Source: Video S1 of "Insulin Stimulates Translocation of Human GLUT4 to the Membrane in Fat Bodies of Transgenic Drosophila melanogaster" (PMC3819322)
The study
The authors express the human glucose transporter GLUT4 in the larval fat body of transgenic Drosophila, and use confocal and total internal reflection fluorescence (TIRF) microscopy to examine where it is and how it moves, with or without insulin and on different diets.

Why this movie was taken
It is the basal condition (no insulin added) for larvae reared on sugar-restricted food (standard food without molasses); a companion movie shows insulin-treated tissue. Live fat body was dissected from third-instar larvae carrying the fat body driver c564-GAL4 and UAS-HA-GLUT4-GFP. Single panel, greyscale: brightness is GFP fluorescence from tagged GLUT4. TIRF illumination reaches only about 110 nm into the sample, so the signal comes mainly from at or near the plasma membrane. The view is a region magnified 4x, so pixels look coarse. Frames are 1 s apart, described as a 60 s recording (the file has 59 frames). No clock, scale bar or labels are visible in the first and last frames.

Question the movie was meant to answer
How do GLUT4-GFP particles near the plasma membrane behave over about one minute without added insulin?

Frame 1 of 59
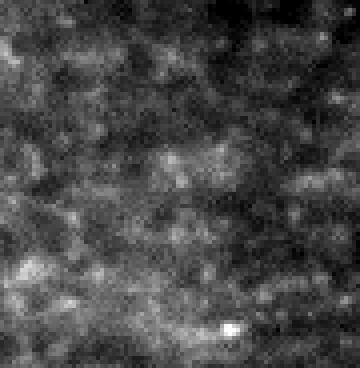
The larval fat body stores fat and glycogen and senses nutrients for the fly, combining roles our adipose tissue and liver share. Here its cells carry human GLUT4 tagged with HA and GFP. In mammalian fat and muscle cells, most GLUT4 is held inside the cell without insulin, cycling slowly through endosomes and specialised storage vesicles. Insulin, acting through PI3-kinase and Akt, relieves the brake on Rab proteins, so vesicles tether, dock and fuse, and glucose uptake rises. Whether fly cells handle the human protein similarly is what this preparation can probe. With no insulin added, the recording tests how often GLUT4 particles arrive, move, linger or leave at the cell cortex.

At the start, the cells already have GLUT4 at or just beneath the plasma membrane: discrete puncta, larger patches and a diffuse haze lie within the evanescent field. The puncta are probably single vesicles or small membrane clusters, and the patches crowded vesicles or endosomes. One especially bright punctum beside an elongated patch may hold more GLUT4 or sit closer to the membrane. The dimmer regions could have less GLUT4 or simply poorer contact with the coverslip. A single frame cannot separate docked vesicles from transporter already inserted in the membrane, nor show movement.

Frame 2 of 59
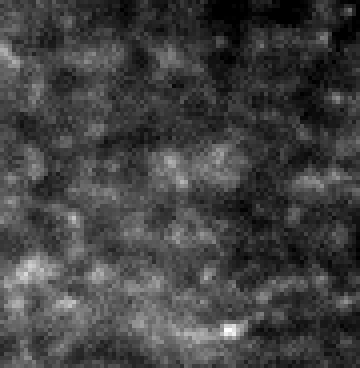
Over this second the fat body cells keep nearly all their cortical GLUT4 where it was. The brightest punctum and its elongated neighbour, the pair of puncta near the middle and the isolated ones in the dimmer region all hold position, so most of these carriers are probably restrained rather than freely diffusing or riding motors. Motor-driven vesicles in other cells often cover roughly half a micrometre to a micrometre in a second. The restraint could be tethering to the membrane or trapping in cortical actin, but GLUT4 already clustered in the membrane, or slow endosomes lying against it, would look just as still.

No punctum flares and spreads outward, as a fusing vesicle releasing GLUT4 into the membrane could, and none clearly arrives or leaves. The whole field dims by about 8%, haze and dark areas included, which points to bleaching or settling illumination rather than GLUT4 uptake. One second is too short to judge the basal exchange rate.

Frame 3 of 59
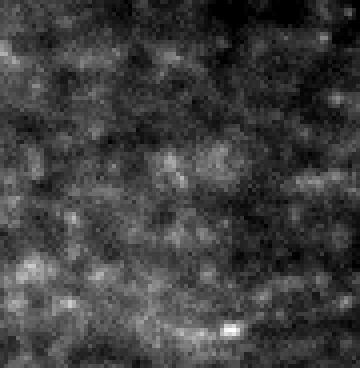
The fat body cells still show no resolved delivery or removal of GLUT4 at the cortex. Two seconds in, the brightest punctum, the middle pair and the isolated puncta in the dim region remain in place, which makes chance stillness in a single interval less likely and favours carriers or clusters that are held there.

The even dimming continues, to about 12% below the start, so a small focus left of the elongated patch that looks weaker and more diffuse is no evidence of a vesicle sinking or GLUT4 spreading. It changes no more than its surroundings and the frame-to-frame flicker.

Stillness need not mean that fusion is absent. In isolated rat adipocytes without insulin, about 95% of fusing vesicles leave GLUT4 clustered at the fusion site, and only the rest release it to spread [PMC10600063]. A retained cluster here would look like a docked vesicle, and a quick dispersal could fall between frames taken one second apart.

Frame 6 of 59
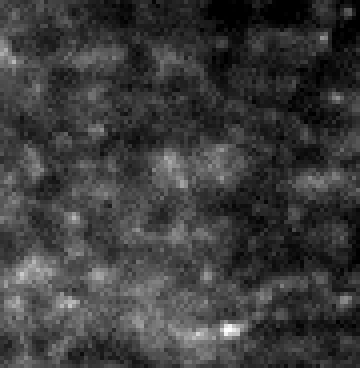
The fat body cells hold their discrete cortical GLUT4 in place for three more seconds. The brightest punctum, the middle pair and the isolated puncta in the dim region have now persisted through five seconds, strengthening the case for tethered carriers or stable membrane clusters.

The main change is shared by the whole field, which has now dimmed by about 15% since the start. Puncta, haze and the darkest areas all lose signal together, so bleaching or settling illumination explains it better than GLUT4 leaving particular sites. A compact focus in the upper middle of the field looks softer too, but once the common dimming is allowed for, its loss is within flicker and I would not call it sinking, loosening or fusion.

Left of the elongated patch, the haze also varies no more than noise would make it. Endosomal membranes could be shifting slightly in depth there, but nothing resolved shows that they are.

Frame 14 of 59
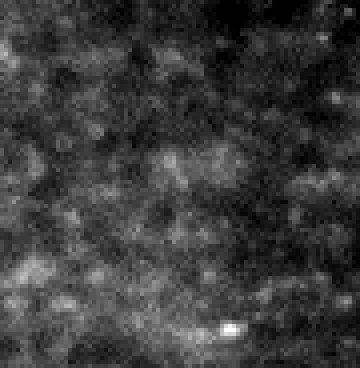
The fat body cells keep most of their discrete cortical GLUT4 in place for another eight seconds, but one faint focus moves. The brightest punctum, the middle pair and the isolated puncta in the dim region have now lasted thirteen seconds without travelling, and the early field-wide dimming has levelled off.

Just beside the small isolated punctum above the brightest one, a dim focus disappears at about 12 s as a similar one appears on its near side, roughly half a micrometre away if the scale matches the companion recording. The simultaneous exchange suggests one loosely held carrier hopping between two sites, though two carriers changing depth in opposition could mimic it.

Slow turnover would fit a brake on GLUT4 exchange without insulin, but stillness is not what that brake alone predicts: in unstimulated rat adipocytes, GLUT4 vesicles move rapidly along the membrane and pause only periodically [PMC10600063]. Retained membrane clusters would also persist.

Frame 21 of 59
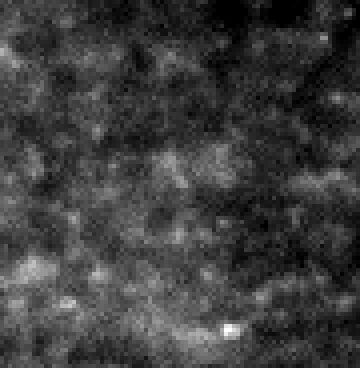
The fat body cells still show no clear GLUT4 delivery or removal, and the established puncta have now lasted 20 seconds in place. The brightest punctum stays compact beside its elongated neighbour, and the lower-left cluster keeps its arrangement, with no lasting halo, track or loss. The faint carrier that hopped remains at its new site, so its move was not a one-frame flicker. Vesicles held at the cortex would fit, as would GLUT4 retained in membrane clusters. Some clusters could even be early endocytic sites: in cultured cells, clathrin-coated pits last about a minute and flat plaques several minutes [PMC2731173], so a punctum this persistent need not be waiting to fuse.

A lower-left punctum sharpens, but it did so briefly a few seconds earlier, so this is fluctuation rather than arrival. A faint focus right of centre is also crisper, though it was already weakly present. Stable puncta do not rule out balanced exchange, since small deliveries and removals could cancel within the diffuse signal.

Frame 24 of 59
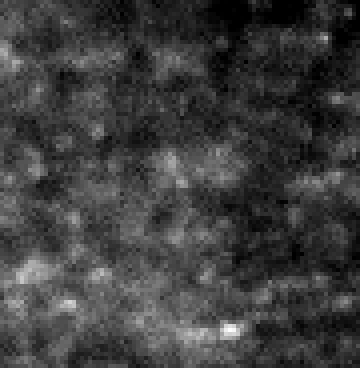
The fat body cells keep exchange of their discrete cortical GLUT4 below what we can resolve: the brightest punctum, middle pair and isolated puncta in the dim region have now held position for 23 seconds, with no track or spreading halo.

The large lower-left patch looks as if its strongest signal passes toward its lower-left edge, but that edge is only recovering from a one-frame dip and the upper part does not fade. This is therefore flicker, not GLUT4 moving within a shared membrane or between carriers.

The faint carrier beside the small isolated punctum leaves the site it took at 12 s and now gives weak signal about midway between its two positions. A short, flexible tether would allow such small excursions, although the signal is close to noise. The faint focus right of centre that had looked crisper has blurred again, without a flare, which fits noise or slight bobbing in depth rather than delivery.

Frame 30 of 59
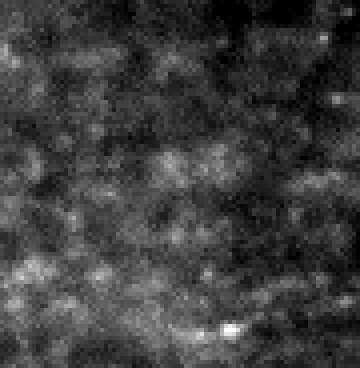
The fat body cells still turn over their resolved cortical GLUT4 too slowly to register at the prominent sites: at 29 seconds, the brightest punctum and the isolated puncta in the dim region remain in place. Such long residence suits tethered carriers or retained membrane clusters better than vesicles briefly visiting the cortex.

The best candidate for a brief visitor is very faint. In the dim band above the central patches, a small focus appears at about 24 s, stays put for some five seconds and is gone by 29 s, with no flare, halo or track. A vesicle that approaches the membrane, pauses and withdraws would behave this way, but the signal is near the detection limit, so I hold this loosely.

The compact lower-left punctum softens after one bright frame, then stays within its usual flicker, so I would not call it fusion or removal. A focus in the elongated patch sharpens, blurs and returns, again suggesting local jostling or noise rather than delivery.

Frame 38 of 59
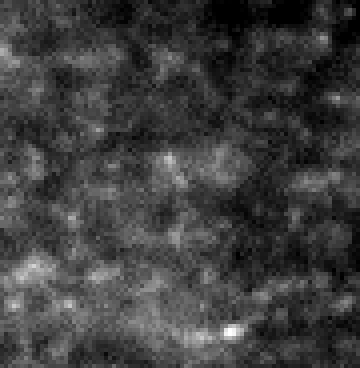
The fat body cells now rearrange GLUT4 over short distances while most of it stays at the same sites. Starting at about 34 s, the brightest punctum creeps away from its elongated neighbour, by some 0.05 micrometre in four seconds, without changing brightness. Nearby puncta do not follow, so this is a carrier shifting on a loose tether, or GLUT4 redistributing between two unresolved ones, rather than tissue drift.

A rounded lower-left focus becomes a short bar. Its original part weakens by about a quarter at 30 s and a new end brightens from 33 s, roughly 0.7 micrometre away, while the total signal there does not fall. An endosome extending a tubule or a neighbouring carrier moving aside would fit better than fusion and radial release.

Dim material beside the upper-middle patch also shifts by about half a micrometre at 30 s and stays there, and at 37 s the faint hopping carrier regains its starting site. The right-hand member of the close pair dims only slightly, within flicker.

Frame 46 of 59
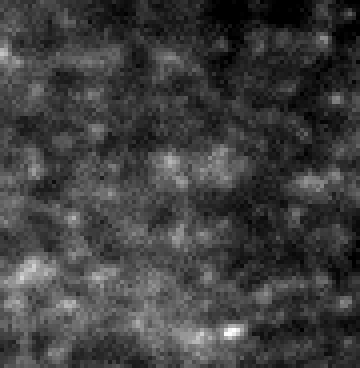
The fat body cells hold their cortical GLUT4 in the arrangement reached in the previous interval. At 45 seconds the brightest punctum stays at its slightly shifted position, the isolated puncta in the dim region have not travelled, and the faint hopping carrier remains at its starting site. A pause after each small move is what a carrier settling between a few tether points would show, though I cannot see the tethers. No flare or spreading halo marks delivery of GLUT4 into the membrane at the resolved sites.

The right-hand member of the close pair is as distinct as it was early in the recording, within two seconds and at the same site, so its slight dimming was not removal. A carrier shifting a little in depth would do this, as would noise.

The lower-left bar dims for a single frame and returns, keeping its elongated form. That stability makes dispersal of GLUT4 by fusion still less likely and suits neighbouring carriers or an extended endosome. The slanted streak nearby persists without clear loss, so it gives no evidence of uptake.

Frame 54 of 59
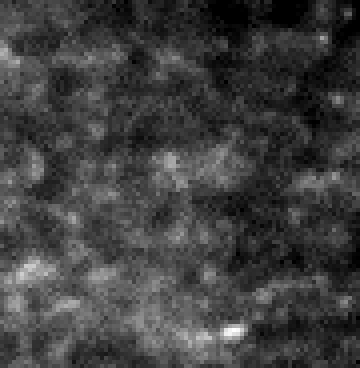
The fat body cells end this interval with the same prominent cortical GLUT4 sites in use, but two carriers make another short move. At 53 seconds the isolated puncta in the dim region remain in place. For these sites, residence approaches the whole recording, so any vesicles there are held rather than visiting briefly, though stable membrane clusters would look the same.

From about 49 s the brightest punctum creeps further from its elongated neighbour, again without dimming, as if its attachment were yielding in steps. At about 52 s the faint carrier beside the small isolated punctum changes site for the second time, taking the near position it held from 12 to 21 s. Returning to the same two places suggests a short tether or a small cage in the cortical actin more than free diffusion, but two carriers alternating in depth remain possible.

In the lower left, the short bars of GLUT4 stay elongated and the slanted streak remains visible. The field as a whole does not dim, so bleaching is not hiding a loss here.

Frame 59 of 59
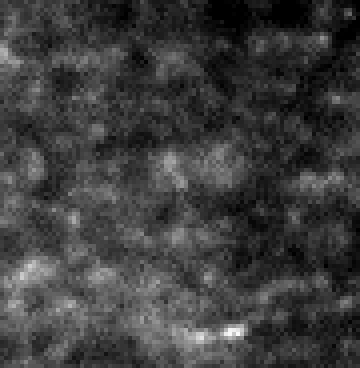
The fat body cells finish the recording with resolved GLUT4 exchange still very slow: about nine in ten foci seen at the start have a counterpart within about 0.3 micrometre at 58 seconds. The brightest punctum has crept about 0.1 micrometre in all and is slightly longer, with its brightness unchanged. One weak focus in the haze left of the close pair has faded gradually to background over the minute, which could be a carrier sinking, removal, or slow spreading of a cluster.

There is no convincing fusion burst or long-range transport. A basal brake on docking and fusion would fit, but so would stable membrane clusters, since in unstimulated rat adipocytes nearly all fusing vesicles leave GLUT4 clustered in place [PMC10600063].

The smaller lower-left bar looks looser, but only within its usual flicker. A focus in the elongated patch sharpens only in the last second, too briefly to call arrival. Exchange too small or quick for this sampling could continue unseen.

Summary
Larval fat body cells store nutrients and respond to insulin. In mammalian fat cells, GLUT4 is mostly held inside without insulin, and insulin signalling through Akt and Rab proteins promotes vesicle docking and fusion. In these fly cells without added insulin, human GLUT4 already occupies puncta, patches and haze at or near the plasma membrane at 0 s. About nine in ten foci still have a counterpart within about 0.3 micrometre at 58 s (distances assume the companion recording's scale), so these carriers or clusters are probably restrained.

The whole field dims by about 15% in the first 5 s, from bleaching or settling illumination, and then holds. The real changes are small and local. A faint focus beside an isolated punctum switches between two sites about half a micrometre apart at 12 s, is back by 37 s and switches again at 52 s. A lower-left focus becomes a short bar between 30 and 35 s. The brightest punctum creeps about 0.1 micrometre, mostly from 34 s on. A weak focus in the haze fades away over the minute. No convincing fusion burst or long-range track appears.

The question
Over about one minute without added insulin, most resolvable GLUT4-GFP particles stay in place, and the few that move do so by half a micrometre or less. Frames 1, 24, 38 and 59 show the persistence, and frames 24 and 38 show the lower-left focus elongating. The insulin-treated companion shows what transport looks like at the same frame rate: a particle crosses about 3 micrometres in some 7 s, near 0.4 micrometre per second, and moves of this kind were absent here. That is one recording of each condition, so it fits an effect of insulin without proving it, and it cannot isolate the effect of diet.

The movie answers the question partly. Low lateral mobility is clear, but particle identity and exchange rate are not. In unstimulated rat adipocytes, fusion runs at about 0.03 events per square micrometre per minute, and about 95% of events leave GLUT4 clustered in place [PMC10600063]. At that rate a field this size, about 200 square micrometres, would have some six fusions, nearly all looking like still puncta. The same review describes basal vesicles moving rapidly along the membrane, so the stillness here is not simply what mammalian cells predict.

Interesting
First, a faint GLUT4 focus alternates between two sites about half a micrometre apart, one fading as the other appears. It could be one carrier hopping on a short tether or within a cage of cortical actin, or two carriers alternating in depth. Confidence is fairly high that the signal alternates, low on the cause. Faster imaging, with and without actin or microtubule disruption, would test this.

Second, the brightest punctum creeps away from its elongated neighbour and lengthens slightly at constant brightness, while nearby puncta barely move. It could be a loosely tethered carrier or two unresolved ones. Confidence in the shift is moderate to high, because it builds steadily, though it is below one coarse pixel. Super-resolution tracking would separate the two, and a pH-sensitive tag on the outward-facing side of GLUT4 would show whether it is already in the membrane.

Third, elongated patches and an arc of GLUT4 persist in the lower right. Larval fat body surfaces carry actin-supported microridges [PMC10202455], so these could be membrane folds, though endosomes or uneven contact with the coverslip could look similar. Their persistence is fairly certain, their identity is not. A plasma membrane marker, endosomal Rab markers and surface staining of the HA tag, which faces outside in the standard construct [PMC7060922], would help.

